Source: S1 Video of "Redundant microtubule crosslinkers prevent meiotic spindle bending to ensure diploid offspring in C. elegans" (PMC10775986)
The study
The authors film meiosis in living C. elegans, inside the uterus of anaesthetised adult hermaphrodites. They remove microtubule-binding proteins (BMK-1, SPD-1, KLP-19, ZYG-8), singly or in combination, and test how this affects the spindle and chromosome separation.

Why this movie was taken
It is the control, with none of these proteins depleted, against which the depletions are compared. GFP::tubulin (green) reports spindle microtubules; mCherry::H2B histone (red) reports chromosomes. One panel, a single focal plane from a spinning disk confocal microscope, with focus adjusted by hand during filming. The methods give 5 s between image pairs; with 104 frames that would be about 8.6 min if every time point is kept. No clock or scale bar is visible in the frames supplied; pixel size is 65 or 46 nm depending on the camera. The caption does not say whether this is meiosis I or II.

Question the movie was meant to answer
In an unperturbed oocyte, how do the shape, length and position of the spindle and the positions of the chromosomes change over time during meiotic division?

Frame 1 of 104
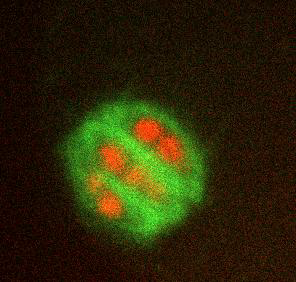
The oocyte builds its meiotic spindle without centrosomes, so microtubules are gathered into bundles and poles by motors and crosslinkers. From other work, *C. elegans* bivalents sit between lateral microtubule bundles. Before anaphase, the spindle shortens and turns until it stands perpendicular to the oocyte cortex (PMC7571700). Chromosomes then separate, first as they approach the poles (anaphase A) and then as the spindle elongates (anaphase B), and one set goes into a polar body. The study removes kinesin-5 BMK-1, the PRC1-family crosslinker SPD-1, kinesin-4 KLP-19 and the doublecortin-family protein ZYG-8, asking how they shape the spindle and move chromosomes. This control shows the process with all four present.

The spindle is now at metaphase or the very start of anaphase. GFP::tubulin shows a broad barrel with thick bundles running pole to pole between the chromosomes. H2B marks paired lobes, each pair lying roughly parallel to the bundles and the pairs side by side across the middle, so the partners are bioriented but still close together. Their bilobed form suggests homologues in bivalents, hence probably meiosis I, although sister pairs in meiosis II can look similar. The fainter lobes probably lie partly out of focus, so this plane need not show all six chromosomes. No membrane is labelled, but a weak cytoplasmic haze ends along a line beside the spindle, probably the oocyte's edge. The spindle lies obliquely to it, its axis roughly 35 to 45° from the overall line of that edge.

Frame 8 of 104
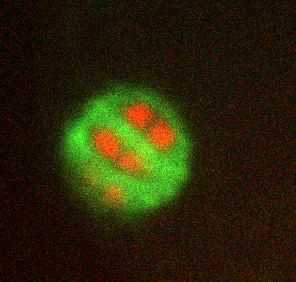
The spindle is probably beginning the shortening that precedes anaphase, while the homologue pairs still hold together. Over about 35 s, if every time point was kept, the GFP::tubulin body becomes about a tenth shorter along its axis but hardly narrower, and the microtubule tips that stuck out at one end have drawn in. In other *C. elegans* oocytes this shortening goes with rotation toward the cortex (PMC7571700), but the bundles keep the same angle here. A shift in focal plane could account for part of the change, since the H2B lobes dim and brighten at different times, one pair almost fading out; loss along the axis alone is less easily explained that way.

The chromosomes have not clearly separated: in the sharpest pair, the distance between lobes is almost unchanged, and thick microtubule bundles still run alongside the pairs. So the spindle is contracting around chromosomes that are bioriented but probably still joined by cohesin, and any shortening so far precedes obvious anaphase A movement.

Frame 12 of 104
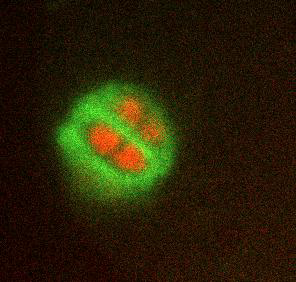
The spindle probably keeps shortening while each homologue pair stays together. Over about 20 s, if every time point was kept, the GFP::tubulin body becomes nearly a tenth smaller, and the pole-side microtubules at one end now lie closer to the chromosomes. The gap within the two clearest pairs barely widens, so the poles seem to be drawing in toward the chromosomes rather than the homologues moving apart. That fits microtubule loss or inward sliding near the poles before cohesin is cleaved, but this movie cannot tell those apart.

The central bivalent now shows both lobes equally sharply, and bundles run along its two sides, as expected if lateral microtubules hold it along the spindle axis. The outer pairs fade as whole pairs, which means they are leaving the focal plane; the same shift may exaggerate the shrinkage. The axis has hardly turned, so there is still no clear sign of rotation.

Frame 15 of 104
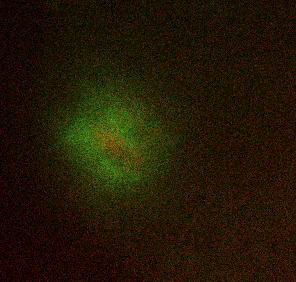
The spindle most likely stays at the same stage, with its homologues still paired, but it has moved almost entirely out of the focal plane. GFP::tubulin and H2B dim together within a single frame, about 5 s, and the faint remnant keeps the same place and axis. Microtubule depolymerisation would not dim the histone signal as well, so this is not spindle disassembly. Worm or oocyte movement, or the manual refocusing, is the likely cause.

Until that jump, the central bivalent kept its two lobes at nearly the same spacing, so anaphase A had not visibly begun. At one pole the microtubule bundles ended as two separate tips with a notch between them, which fits an acentrosomal pole built by gathering bundles rather than by a single organising centre.

The focal plane was evidently drifting, as the outer pair was already fading, so the shortening proposed in earlier notes is less certain and needs checking once focus returns.

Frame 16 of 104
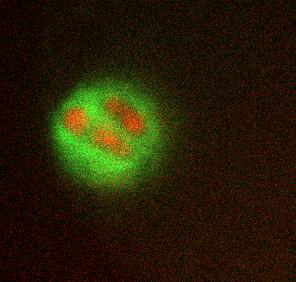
The spindle has survived intact, with most of its chromosomes still unseparated. Over one frame, GFP::tubulin and H2B both recover fully, too fast for a spindle to reassemble, which confirms that the dimming was a loss of focus. The bivalent farthest from the thick lateral bundle still shows two joined lobes along the spindle axis, and the central one is a continuous elongated mass, so homologues are probably still held together by cohesin.

A third, rounded chromosome mass lies closer to one pole, with no partner clearly resolved. It could be a bivalent seen nearly end-on, one lobe of a pair whose other half is out of plane, or a chromosome off the metaphase plate; one lone mass is not evidence of anaphase A.

The microtubules form a nearly round body without distinct poles. This fits a shortened spindle, but an oblique section would look similar, so shortening and any rotation toward the cortex remain unproven.

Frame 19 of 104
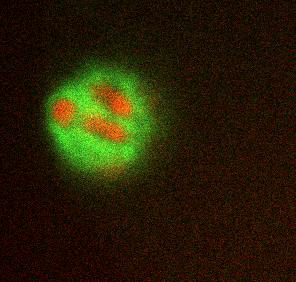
The spindle is probably starting to rotate, with its homologues still paired. Over about 15 s, microtubules and chromosomes shift together by roughly a seventh of the spindle's width, and the bundles and the three sharp chromosome masses turn the same way by up to about 10°. Compared with the last clear view before the loss of focus, the bundles have turned by about 15°. The haze edge, probably the oocyte's surface, keeps its place and slope, so turning of the whole oocyte is not a sufficient explanation. Small movements of the worm could still add to the shift.

Faint H2B masses now emerge at the spindle's edge, clearest beyond the thick microtubule region, so chromosomes lie around the central bivalent at different depths, as in the ring arrangement seen end-on in other *C. elegans* oocytes. Here the bundles still run along the plane of view, so the spindle is seen mainly from the side. Its round outline therefore fits real shortening, although some tilt in depth may add to it: the spindle is about a fifth shorter than at the start.

The central bivalent briefly shows two lobes, then looks continuous at nearly its earlier length: changing focus, not anaphase A.

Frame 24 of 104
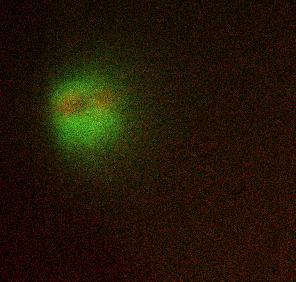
The oocyte is rotating and shortening its spindle before anaphase. Until focus is lost in the last frame, about 20 s if every time point was kept, the GFP::tubulin bundles turn steadily by more than 20° in the same direction as before. The line through the lone mass and the nearest lobe of the central mass turns by nearly as much. The haze edge stays where it was, so the axis goes from about 45° to about 70° from the probable oocyte surface. In other *C. elegans* oocytes, spindles shorten and rotate to stand perpendicular to the cortex before anaphase (PMC7571700); dynein is a likely motor, but nothing here reports it.

The spindle also becomes about a sixth shorter along its axis while its width hardly changes, which defocus would not do. Both labels dim together only in the last frame, and that is lost focus.

The focal plane passes through the spindle at different depths meanwhile. The bivalent farthest from the thick band fades, a chromosome beyond the band sharpens and then weakens, and the central mass loses one end, leaving one rounded lobe. That lobe and the lone mass lie along the spindle axis at an almost constant spacing, so they are probably partners of one bivalent, still no farther apart. Anaphase A has not visibly begun.

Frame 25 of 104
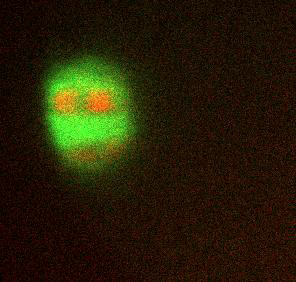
The spindle is intact and probably at late metaphase or the very start of anaphase, since focus returns within one frame and GFP::tubulin and H2B brighten together. Two compact chromosome masses now lie end to end along the spindle axis with a clear gap between them. Across the thick microtubule band, a fainter pair has the same arrangement and nearly the same spacing. Two parallel pairs flanking one bundle are what bioriented homologues held by lateral microtubules would look like.

The lone mass in earlier notes may therefore be one homologue of the upper pair rather than a separate or misaligned chromosome, though one plane cannot prove it. If so, these homologues may have begun to part. However, the two masses were about as far apart in the preceding blurred frame, so no separation is shown over this interval.

The microtubule body is shorter along its axis than it is wide, and chromosomes reach close to one end. This again favours a shortened spindle, although tilt in depth could foreshorten it.

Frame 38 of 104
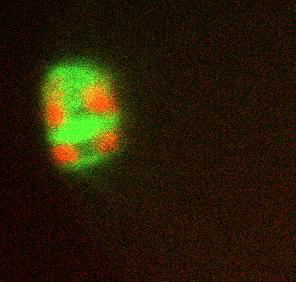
The oocyte has entered anaphase A. Over about 65 s, if every time point was kept, the upper pair flanking the thick central bundle opens along the spindle axis by about a quarter. Its spacing stays flat for the first 25 s and then widens steadily. The lower pair opens too, but it was blurred at first, so its gain is less certain, at least an eighth once sharp. GFP::tubulin meanwhile becomes about a seventh shorter along that axis. The chromosomes now sit at the spindle's ends, with little microtubule signal beyond them. Separation while the spindle shortens cannot come from spindle elongation, so this is chromosome-to-pole movement, not anaphase B. The focal plane jumps once early on, but both pairs keep opening after that.

Separase has presumably cleaved the cohesin holding partners together. Microtubule loss near the poles could contribute to the shortening, but total tubulin cannot show where subunits are lost. Bundles remain dense beside the pairs, fitting lateral bundles around chromosome channels.

Rotation finishes early in this interval: the axis turns by roughly another 15° and then holds, standing close to perpendicular to the haze edge, with one chromosome set beside it. So the spindle now points at the probable cortex as the homologues part.

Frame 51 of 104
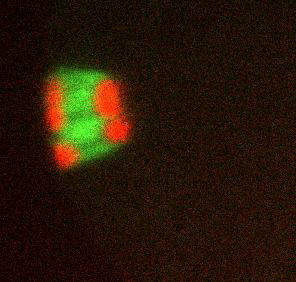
The oocyte is passing from anaphase A into anaphase B. Over about 65 s, if every time point was kept, the partners in the upper pair move roughly a quarter farther apart and those in the lower pair about a third, with the lower pair's fastest opening in the last 20 s. The spindle, measured across both labels, keeps shortening slightly for the first half, to about half its length at the start of the movie. In the last 15 to 20 s it lengthens again by nearly a tenth. From then on, chromosomes already at the ends are carried apart by an elongating array, so movement to the poles can no longer explain all the separation.

Pole-side microtubules are being lost. The thick lateral bundle, which reached past the chromosomes, now ends between the two sets. GFP::tubulin dims while H2B sharpens, which defocus alone would not produce, though bleaching could contribute. In other *C. elegans* oocytes, microtubules between the separating chromosomes are thought to push them apart (PMC5684144), so sliding or growth there could be acting here; this label cannot show either.

One set is also drawing together, while the lower pair tilts and the upper one does not, so this is regrouping, not whole-spindle rotation.

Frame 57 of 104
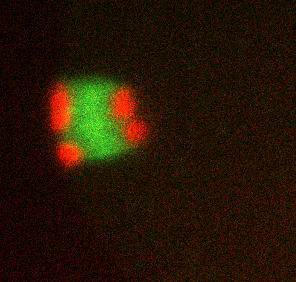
The oocyte is now in anaphase B. Over about 30 s, if every time point was kept, partners in both pairs move nearly a fifth farther apart at a steady pace. The chromosomes already sat at the spindle's ends, with almost no GFP::tubulin beyond them, so they are separating because the microtubule array between them is lengthening. The gap between the upper partners' inner faces widens by about a third, yet tubulin still fills it. Sliding with microtubule growth, or longer spread of existing microtubules, could do this; the dimming of the brightest bundle cannot decide between them.

The array is also being reorganised. The weak-tubulin channels between the bundles fill in, leaving a more even midzone, slightly narrower across. Some blur may contribute, though chromosome edges stay fairly sharp. Two lobes in one chromosome set merge into a single bar, while a mass in the opposite set shrinks, probably as a neighbour leaves focus. Both sets drift the same way, so unequal pole movement cannot be inferred.

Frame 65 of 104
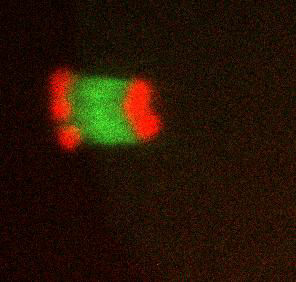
The oocyte continues anaphase B, and the chromosome sets are spreading apart at a steady pace. Over about 40 s, if every time point was kept, the upper partners move nearly a quarter farther apart and the lower ones about a sixth. GFP::tubulin spans the growing gap but becomes nearly a fifth narrower across, while the chromosome sets keep almost the same breadth. The midzone is therefore lengthening and slimming, as expected if microtubules slide and bundle together, or if peripheral ones are lost while the rest grow. Total tubulin cannot separate these possibilities.

The haze edge, probably the oocyte's surface, shifts inward in this view while the outer set stays where it was and the inner set moves along with the edge. Relative to the oocyte, then, the inner set keeps about the same depth and the outer set is carried outward, across the line of the edge. That is what a lengthening midzone would do when it pushes one set into a budding polar body, though no membrane is labelled and the edge can be followed only beside the spindle. The inner set also joins into one continuous mass, through regrouping or a change in focus.

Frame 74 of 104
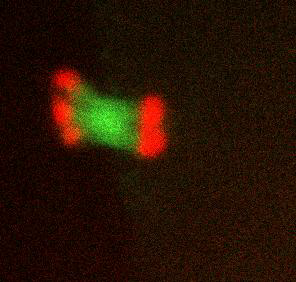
The oocyte is in late anaphase B and has probably begun forming the polar body. Over about 45 s, if every time point was kept, the chromosome sets move about a seventh farther apart, more slowly than before. GFP::tubulin is now concentrated mid-way between them, fading toward the chromosomes, and the midzone becomes more than a third narrower. Midzone bundling, or loss of microtubules nearest the chromosomes, could both do this; SPD-1 and its partners bundle antiparallel microtubules in other midzones.

Mostly in the second half, the array skews by about 15°: the inner set shifts sideways relative to the outer one, and one margin of the midzone turns concave, with faint tubulin still reaching the outermost chromosome. The cytoplasmic haze now ends alongside the midzone rather than near the outer set, which lies beyond it. That would fit cortex closing around the spindle, but the membrane is unlabelled, so a furrow is not shown. The inner set straightens into a compact bar, while the outer set still shows three separate lobes.

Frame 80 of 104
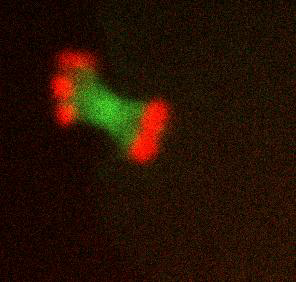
The oocyte keeps the spindle in late anaphase B: elongation is slow while the midzone narrows further. Over about 30 s, if every time point was kept, the chromosome sets separate only about 7% more, but the GFP::tubulin array thins by roughly a quarter at its waist, and both margins are now concave. Constriction by an ingressing polar-body furrow could cause this, as could midzone bundling or loss of peripheral microtubules; without a membrane label they cannot be told apart. The cytoplasmic haze still ends beside the midzone, leaving the outer set beyond it, which favours polar-body formation.

The spindle also turns by nearly 20°, mostly in the last 10 to 15 s. The midzone and both sets turn together, so the microtubules still link them mechanically. Uneven cortical closure could twist the array, but the haze edge seems to tilt the same way, so oocyte movement may contribute. The outer set curves around the midzone's end, with its farthest lobe broadening, perhaps as another chromosome enters focus.

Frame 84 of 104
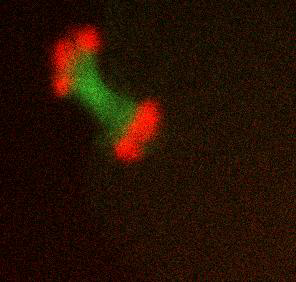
The oocyte keeps its spindle in late anaphase B, and the array is now swinging and thinning more than lengthening. Over about 20 s, if every time point was kept, the sets separate only about 5% more while the spindle axis turns roughly another 15°. Both sets and the midzone turn together, so the turn is now sustained. The outer set travels farthest, sliding along the haze edge, which seems to tilt less. This favours swinging relative to the oocyte surface, perhaps because uneven furrow closure or confinement pushes the forming polar body sideways, although oocyte movement may add to it.

GFP::tubulin dims and its waist narrows further, while H2B stays sharp. Microtubule loss has therefore probably begun alongside compaction, though bleaching or a tilt in depth could contribute. The midzone also bends, with microtubules still reaching the outermost chromosome. The outer set now caps its end as an arc, while a lobe becomes distinct at one end of the inner bar. The midzone remains continuous, so nothing shows that the polar body has been cut off.

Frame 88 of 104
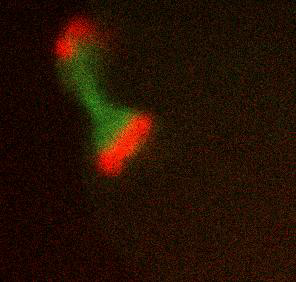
The oocyte is drawing the late-anaphase midzone into a thinner, bent stalk, which continues between the two chromosome sets. Over about 20 s, if every time point was kept, the GFP::tubulin waist narrows by roughly a quarter and the array flares into a funnel against the inner chromosome bar. Narrowing along only part of the length suggests local constriction, as a furrow closing around the spindle would produce, rather than even microtubule loss. Midzone bundling could look similar, and no membrane is labelled.

The spindle keeps turning, by about 15°, with the inner bar rotating in step, so the stalk probably still couples the sets. The sets appear more than a tenth farther apart, but the outer set's lobes fade one after another while the inner bar stays sharp. The outer end is therefore probably tilting out of focus, which makes that length uncertain and partly explains its weaker tubulin. The mid-stalk dims too, fitting continued microtubule loss, though tilt or bleaching may contribute.

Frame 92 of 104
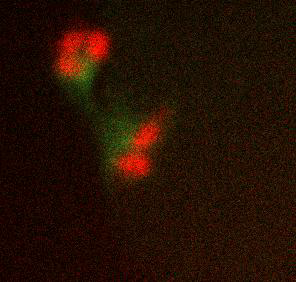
The oocyte has stopped lengthening the spindle and is now probably dismantling its midzone. Over about 20 s, if every time point was kept, the chromosome sets stay about the same distance apart and the axis turns only slightly. GFP::tubulin, however, thins where the stalk meets the inner funnel and then fades, leaving a tapered remnant beneath the outer set and a diffuse patch against the inner one. H2B stays bright in both sets, so general defocus cannot explain the loss. Microtubule disassembly is likely, and a closing furrow could pinch the stalk at this point.

The focal plane did shift, though: within one frame the outer set regains its separate lobes, supporting the earlier reading that they had only tilted out of focus. The inner bar changes to two masses and a fainter third, probably for the same reason rather than by dispersing. The stalk may therefore continue at another depth, and with no membrane label, polar-body abscission is not shown.

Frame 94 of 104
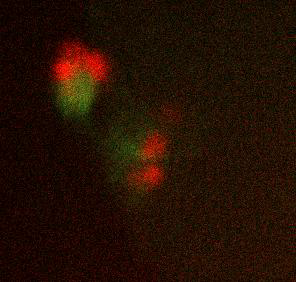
The oocyte still keeps a substantial microtubule bundle on the outer, probably polar-body, side, so midzone disassembly is less advanced than the last note implied. Within about 5 s, if every time point was kept, the tapered GFP::tubulin remnant becomes a brighter, broader, streaked bundle with a blunt end, cupped by the outer chromosomes. The outer H2B lobes rearrange at the same moment, while both labels weaken at the inner set. This points to a focal shift down the outer half, rather than rapid regrowth of microtubules.

The bundle ends abruptly, with almost no tubulin between it and the diffuse patch beside the inner set. That would fit a midzone broken or pinched nearer the inner side, leaving most surviving microtubules with the outer chromosomes. However, a thin stalk could cross the gap at another depth, and no membrane is labelled, so severing is not shown. The sets stay almost the same distance apart, consistent with finished elongation.

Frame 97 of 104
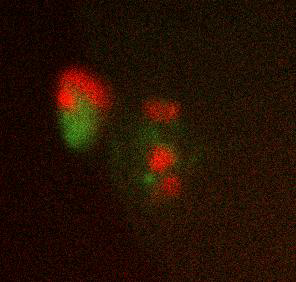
The oocyte now seems to hold two separate microtubule populations: a dense bundle with the outer, probably polar-body, chromosomes and a sparse network around the inner set. Over about 15 s, if every time point was kept, the outer GFP::tubulin bundle brightens and loses its streaks but keeps its blunt, rounded end. It points past the inner set, more than 30° off the line between the sets, and no stalk is seen joining them. This strengthens the case for a broken or pinched midzone, though a link at another depth remains possible and abscission cannot be seen. Focus may explain the brightening.

The inner chromosomes sharpen unevenly. The faint third mass becomes a clear two-lobed one, so it was probably out of focus rather than newly dispersed. Weak tubulin now lies between and beyond these chromosomes, with a small bright focus beside two of them. This may be leftover spindle or, if this is meiosis I, the first microtubules of the meiosis II spindle. The outer set shifts sideways relative to the inner one without elongation resuming.

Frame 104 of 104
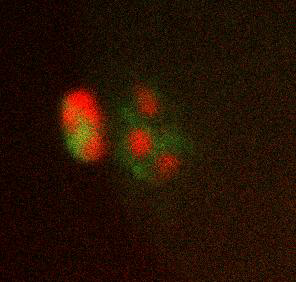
The oocyte is probably assembling new microtubules around the chromosomes it retains. Over about 35 s, if every time point was kept, the sparse GFP::tubulin around the inner set becomes a broader network with several patches between and beside the chromosomes. Its signal roughly doubles in the first 20 s. It then falls back by about a fifth as the inner chromosomes dim, so focus contributes, but it stays well above where it began. This favours early meiosis II spindle assembly over leftover spindle. One inner mass stays two-lobed for much of the interval, as a sister-chromatid pair would, supporting meiosis I for this division. No bipolar spindle has formed yet.

The outer chromosomes and their bundle now form a compact, smooth oval beyond the oocyte's haze, as expected for polar-body contents. H2B spreads along the bundle's inner-facing flank, mostly within one frame as the inner chromosome dims, so a focal shift probably exposes chromosomes already there. The sets lie about a third closer together, perhaps because the midzone no longer holds them apart or because the view has tilted. No stalk is visible, but abscission remains unproven.

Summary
The oocyte separates its chromosomes on an acentrosomal spindle in which lateral microtubule bundles flank paired chromosomes, probably meiosis I bivalents. Times assume 5 s per frame. Until about 2 min, the pairs stay together while the spindle shortens by more than a third. From about 1.2 to 2.8 min it also rotates by about 60°, from oblique to nearly perpendicular to the haze edge that probably marks the oocyte surface. Between about 2.4 and 3.1 min, partners move about a quarter farther apart as the spindle still shortens: anaphase A. The spindle is shortest, about half its starting length, at about 3.5 to 4 min. Anaphase B then proceeds as the microtubules between the sets lengthen, slowing after about 5.3 min. The inner set keeps its depth below the edge while the outer set is carried across it.

From about 6 to 7.3 min, the midzone narrows, bends and swings. A closing polar-body furrow could contribute, but no membrane is labelled. By about 7.6 min the midzone breaks down or leaves focus. At 8.6 min, a compact outer mass, probably polar-body contents, retains a tubulin bundle, while sparse microtubules surround the inner chromosomes, probably early meiosis II assembly.

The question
The movie answers most of the question. It clearly shows the order of chromosome movement: paired (frames 1–29), separating while the spindle shortens (30–45), then carried apart by a lengthening midzone (49–74). The spindle changes from a broad barrel to a short body wider than it is long (25), then to a block between two chromosome sets (57), a narrow bent stalk (84–88), and separate microtubule populations (97–104). Its position changes too: it moves toward the haze edge and turns one end to it (14–34) before or as the chromosomes part.

Focus shifts in frames 15–29 and possible tilt limit the exact amounts of early shortening and rotation, and rotation in depth cannot be measured. Late swinging is clear (78–88), but the cortex is inferred only from cytoplasmic haze. Without a scale bar, I give proportions rather than lengths, and one control shows no variability.

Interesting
1. The outer chromosomes keep a dense microtubule bundle after the midzone link disappears from view, while tubulin at the inner set is sparse (frames 94–104). Midzone breakage nearer the oocyte, or slower disassembly in the polar body, could cause this. I am moderately sure of the asymmetry and unsure of its cause. Z-stacks with a membrane marker and labelled SPD-1 would locate the break.

2. The late-anaphase array swings and bends, both sets turning with the midzone (frames 78–88). Uneven furrow closure might push it sideways. The swing is fairly certain, the force is not. Filming membrane and myosin, then perturbing actomyosin contraction after chromosome separation, would test this.

3. Microtubules spread around the inner chromosomes while the outer bundle persists, and the sets end about a third closer together (frames 97–104). Meiosis II assembly may overlap with disposal of the old spindle, and loss of the midzone strut may allow recoil. Assembly is probable; recoil is a guess, since tilt could mimic it. Longer 3D filming and laser cutting of the midzone would distinguish these.

